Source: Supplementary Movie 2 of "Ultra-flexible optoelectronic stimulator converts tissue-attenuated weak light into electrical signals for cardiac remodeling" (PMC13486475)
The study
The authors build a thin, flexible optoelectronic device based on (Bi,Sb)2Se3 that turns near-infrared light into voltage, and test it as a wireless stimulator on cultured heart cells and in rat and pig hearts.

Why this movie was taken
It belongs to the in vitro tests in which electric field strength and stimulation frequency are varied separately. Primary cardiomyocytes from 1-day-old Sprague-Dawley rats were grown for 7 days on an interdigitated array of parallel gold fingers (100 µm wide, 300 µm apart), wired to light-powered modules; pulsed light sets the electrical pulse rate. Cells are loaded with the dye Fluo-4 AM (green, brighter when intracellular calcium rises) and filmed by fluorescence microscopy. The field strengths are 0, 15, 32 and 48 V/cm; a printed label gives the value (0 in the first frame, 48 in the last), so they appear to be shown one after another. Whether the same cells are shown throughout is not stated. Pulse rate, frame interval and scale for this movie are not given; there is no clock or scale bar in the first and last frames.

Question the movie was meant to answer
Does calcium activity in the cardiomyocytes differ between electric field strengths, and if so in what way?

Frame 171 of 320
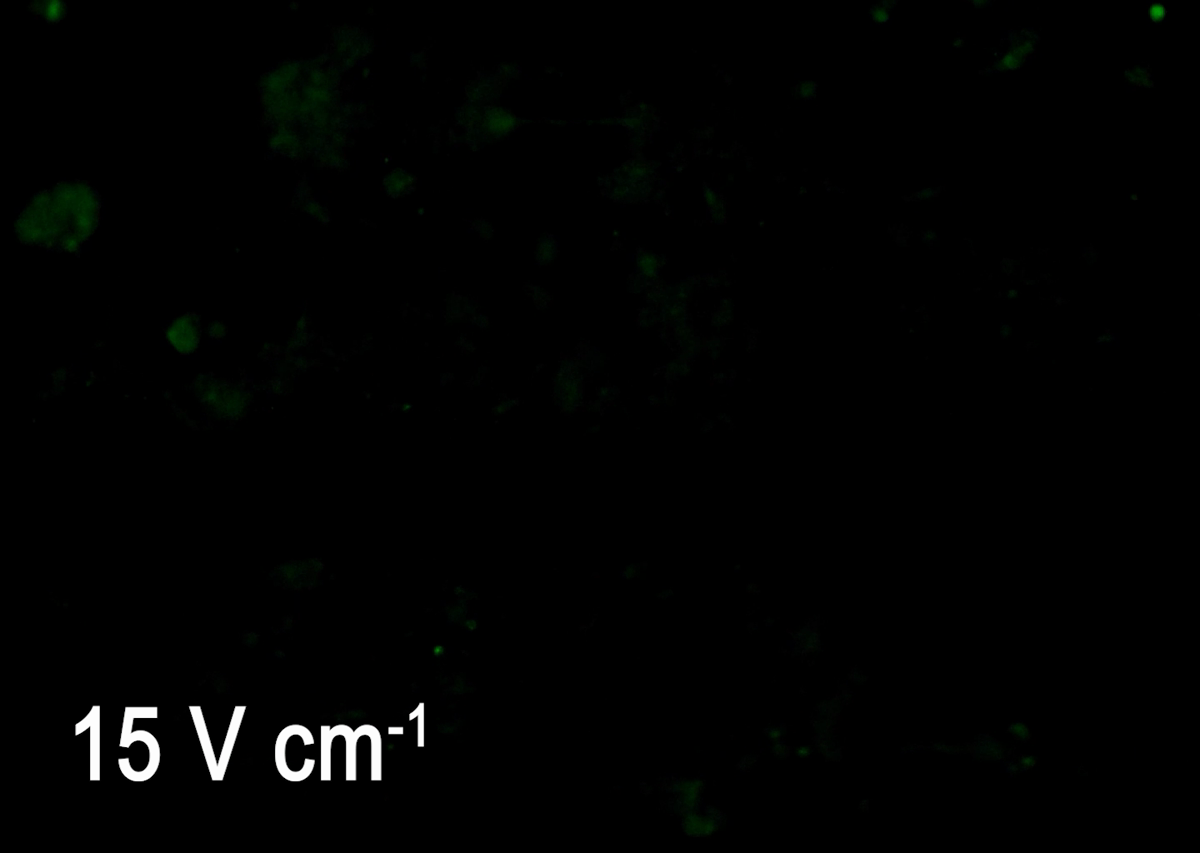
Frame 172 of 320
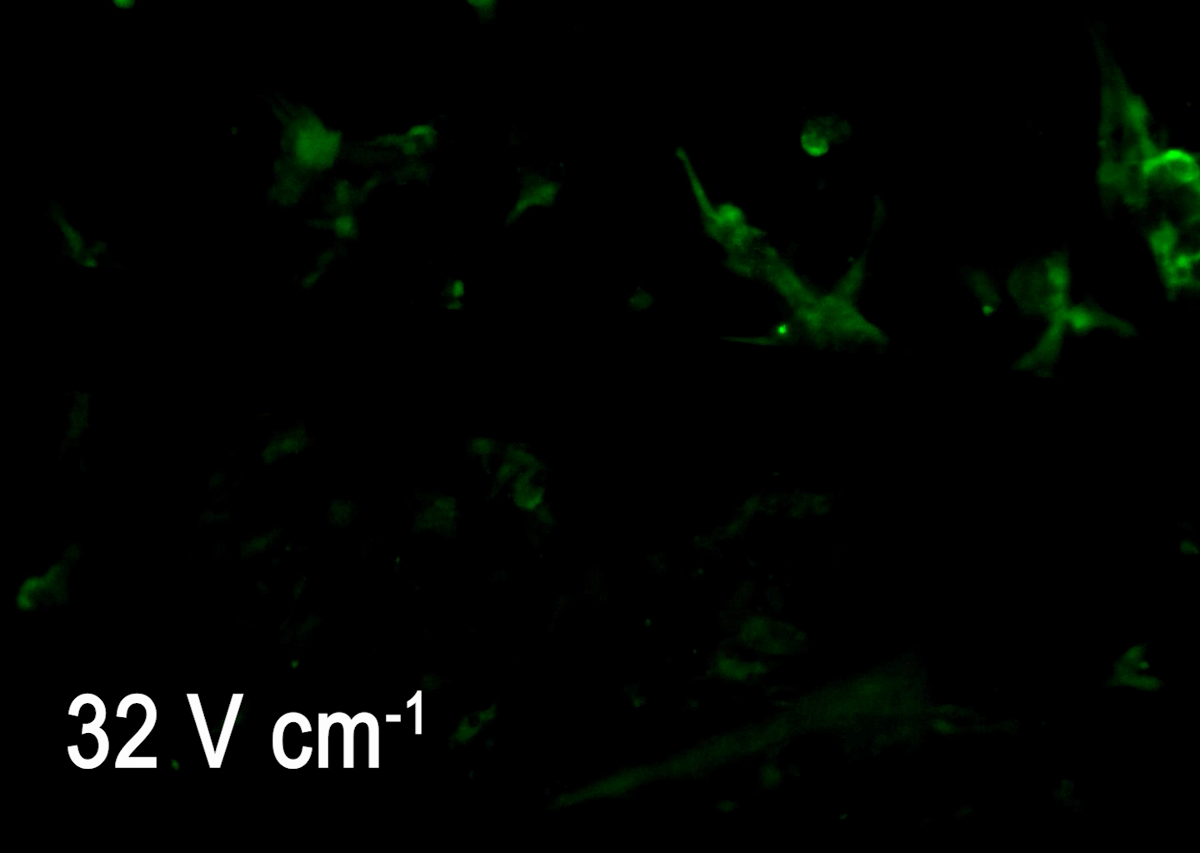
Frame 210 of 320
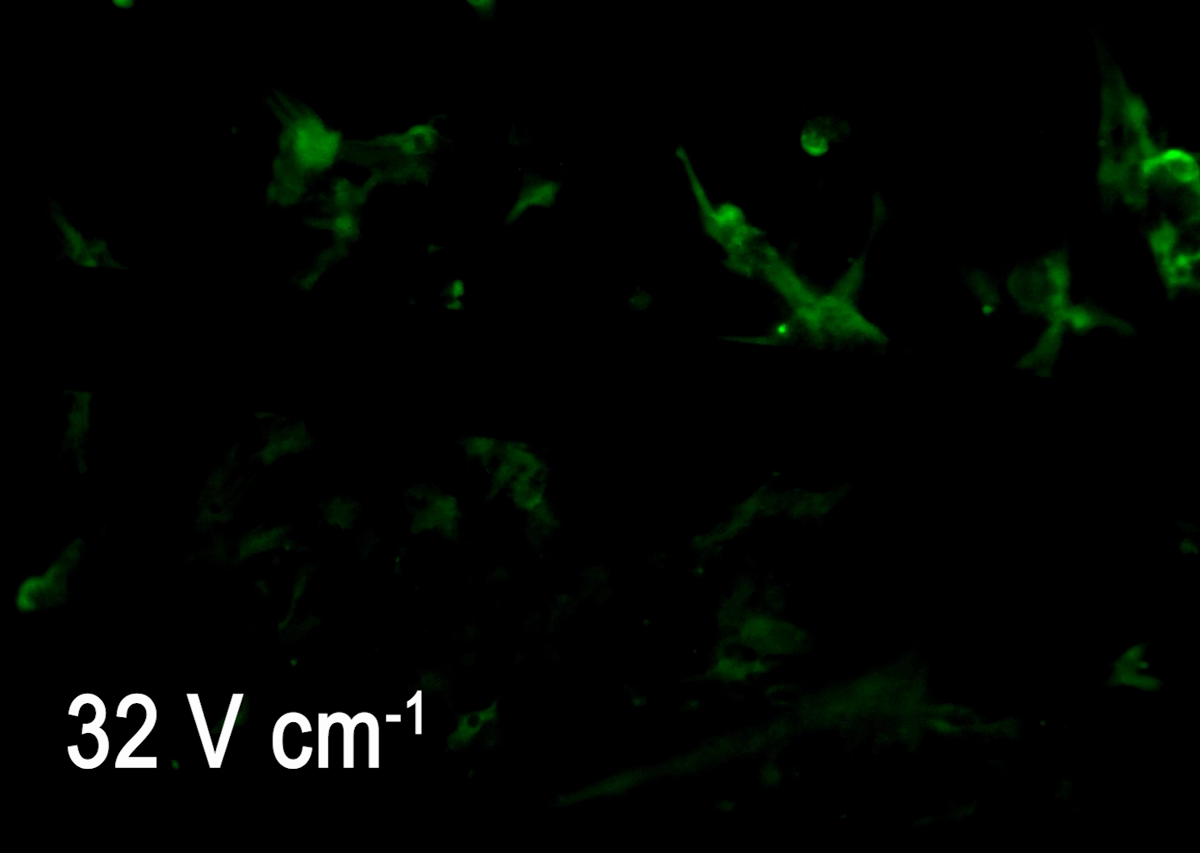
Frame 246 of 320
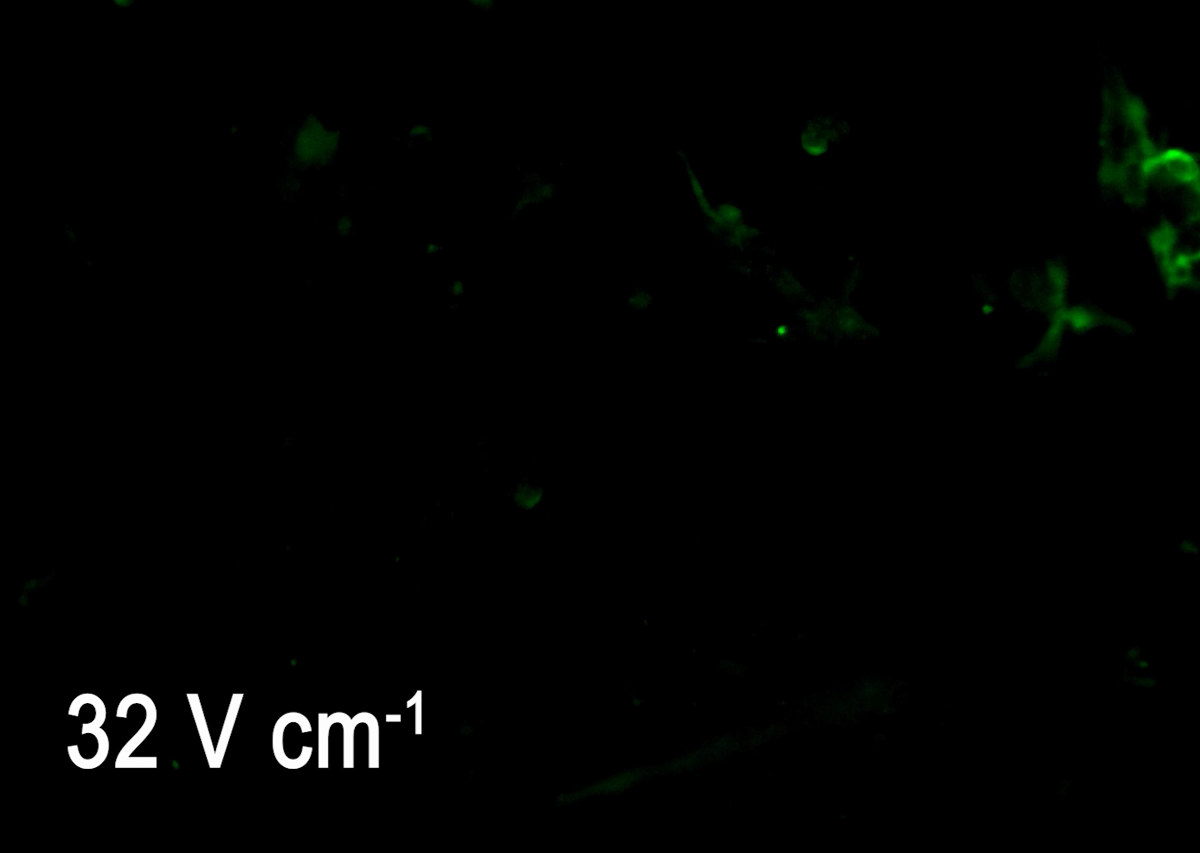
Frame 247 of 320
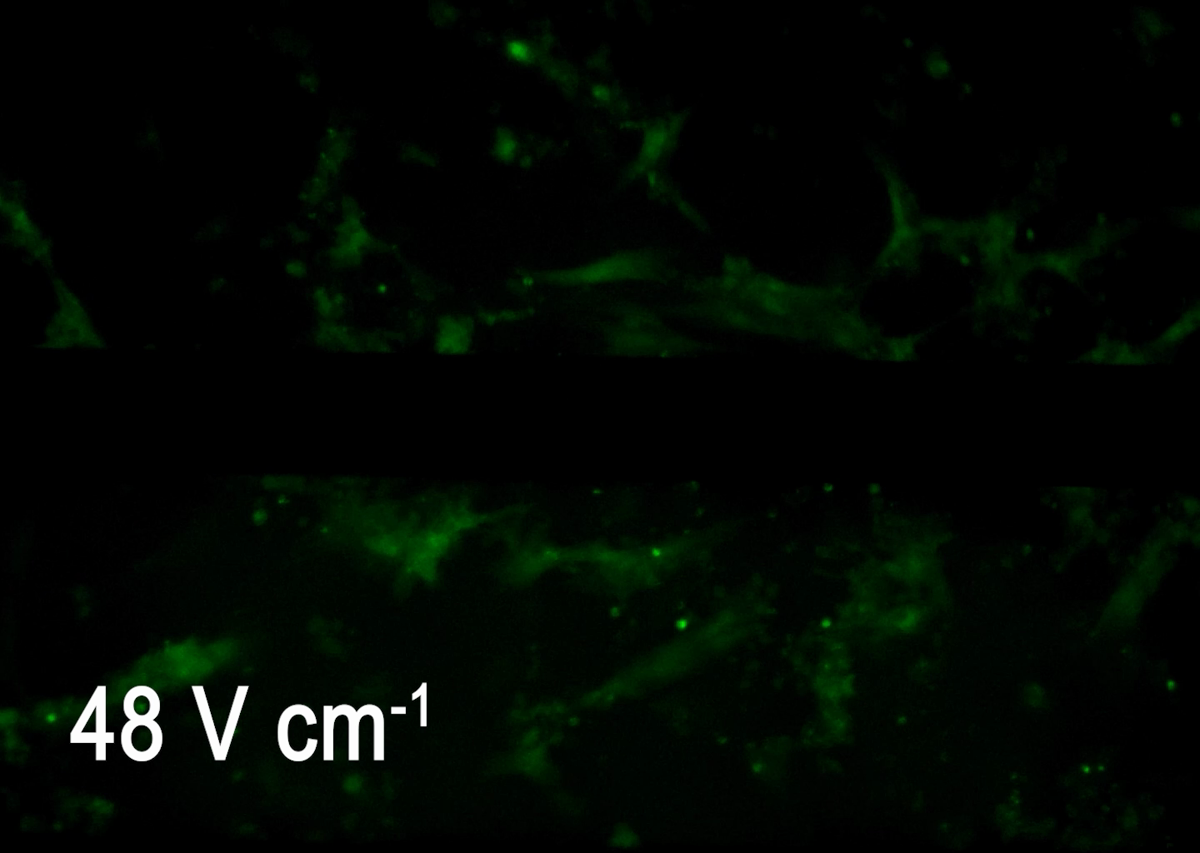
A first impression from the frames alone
The 32 V/cm rhythm is clock-like, while the 15 V/cm rhythm wanders and the 0 V/cm rhythm slows. Using the beat frames in the notes, all thirteen 32 V/cm beats fall within about half a frame of a single grid of 5.58 frames, which is the sampling limit. The 15 V/cm beats depart from their best end-to-end grid (8.3 frames) by up to about 1.6 frames, with gaps from about 7.5 to 9.5. The 0 V/cm gaps lengthen from 14 to about 16. The 48 V/cm gaps are plainly irregular. Timing jitter can be compared between different cells, whereas brightness cannot. Clock-like precision at 32 V/cm only would fit an external pulse train capturing those cells, with 15 V/cm still running on its own pacemaker. This is inference: a stable intrinsic pacemaker could do the same, and half-frame uncertainty in each beat time weakens the 15 V/cm comparison.

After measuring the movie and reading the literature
Steady heart-cell rhythm at 32 V/cm, probably not pacing
The one field of heart cells filmed at 32 V/cm beats much more evenly than the one filmed at 15 V/cm, but its rhythm (about 0.9 beats per second) matches none of the pulse rates the paper names, and in the companion movie none of the measurable cell regions followed the labelled pulses, so evenness alone does not show that pulses drive the cells.

What cannot be tested comes first: the movie carries no pulse times, I found no pulse rate for this series, and each strength has one field of different cells. Only timing is seen; cause is untested.

The reader saw the timing correctly. Onsets fitted at sub-frame precision in 14 of 14 regions per field put thirteen beats at 32 V/cm on one grid of 5.54 frames, with 0.09 frame scatter. Nine beats at 15 V/cm scatter by 0.65 frame. At 0 V/cm, gaps lengthen from 14.3 to 15.7 frames; 48 V/cm shows irregular bursts. Synthetic clocks and planted jitter are recovered faithfully. In equal five-beat windows, 32 V/cm (9 windows) is steadier than 15 V/cm (5 windows) throughout.

Capture by pulses is not supported. The movie matches Fig. S13b at 0.2 s per frame, giving 0.90 Hz. The paper names 1, 2 and 3 Hz, and Fig. 2h plots cycles about twice as long as labelled, so 0.5, 1 and 1.5 Hz are also candidates. The rhythm fits neither set. In Movie 3, 0 of 37 usable regions follow the labelled rate or half of it, while synthetic cells that do were recognised every time. Nor is steadiness special to 32 V/cm: with its slowing removed, the unstimulated field reaches 1.4% of its period, within the 32 V/cm range of 0.2-1.7%.

Several results point the other way. Uncorrected, 0 V is less steady (3.3%), and it has five beats. The 32 V/cm rhythm shows no detectable drift, and its intervals anticorrelate (-0.54), as a clock would. In Movie 3 the dominant rate rises with the label (about 0.63, 0.81, 1.19 Hz), so pulses may influence rate. Movie 3's field strength was not found. On the device itself (Movie 1), periods near 1 s hint at following, but the fit is unstable.

My reading, about 70%, is that the 32 V/cm segment shows a coupled patch on its own steady pacemaker. Capture at an unstated rate near 0.9 Hz, or a time axis 10% wrong, keeps about 20%.

The source plots the traces that show the contrast (Fig. S13b) and claims better synchronisation, without naming regularity. Field pacing of neonatal rat cells (PMC3614864) and wide variation in unstimulated rhythm (PMC8178324) are known. What remains is a caution: an even rhythm is not by itself evidence of pacing here.

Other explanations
(a) 1:1 capture by a pulse train at 32 V/cm: about 20%. For: points (b) and (d) above. Against: 0.90 Hz is not a stated or plotted rate; 0 of 37 regions followed pulses in Movie 3. Survives if the unstated rate was near 0.9 Hz, or if true frame spacing was 0.18 s so that 5.54 frames is 1 s, which needs the published axis to be 10% wrong.
(b) Frame-timing or splice artefact causing the 15 V/cm wander: under 5%. Deviations are not whole frames, fits reach R2 0.996-0.999 in 13 of 14 regions (one 0.961), no repeated frames.
(c) Measurement resolution making the contrast: excluded by the synthetic test.
(d) 15 V/cm beats on a hidden grid with skipped pulses: about 5%. Best grid R 0.68 against surrogate 95% of 0.84; low power with 9 beats.

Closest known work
PMC3614864 (passages read), nearest: neonatal rat cardiomyocytes paced at 1, 2 and 3 Hz at 2.5 and 5 V/cm; contractions synchronised with pacing and returned to spontaneous rhythm afterwards; 5 V/cm more uniform. Same: field dependence of pacing in this cell type. Differs: pulses known, much lower fields, no interval jitter in passages read.
PMC8178324 (passages read): mean intervals and interval CV of unstimulated mouse primary and human stem-cell cardiomyocytes; isolated-cell means range 0.12-5.3 s and CV varies. Same: cells differ in rate and regularity with no stimulus. Differs: no field.
PMC9541716 (passages read): beat-rate variability and shifting pacemaker sites in unstimulated murine cultures.
PMC13486475: the source, opened.
PMC12900431: abstract only.
Left as new: only a number for jitter in one field per strength.

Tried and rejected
Half-height crossing as sole method (coarser; same ranking). First synthetic control diverged from unbounded fits; replaced. Hidden pulse grid at 15 and 48 V/cm: no period beats surrogates. Movie 1 as captured positive control: full-length fits 1.002 s (LPL) and 0.996 s (HPL) assuming 30 fps at x2, but LPL halves give 1.012 and 0.860 s, so not relied on; if true, it shows pulse following on the device, not on this electrode array. Movie 3 jitter: near-duplicate frame pairs leave about 25 distinct frames per rate, too few. A check returned no output; rerun as a check.

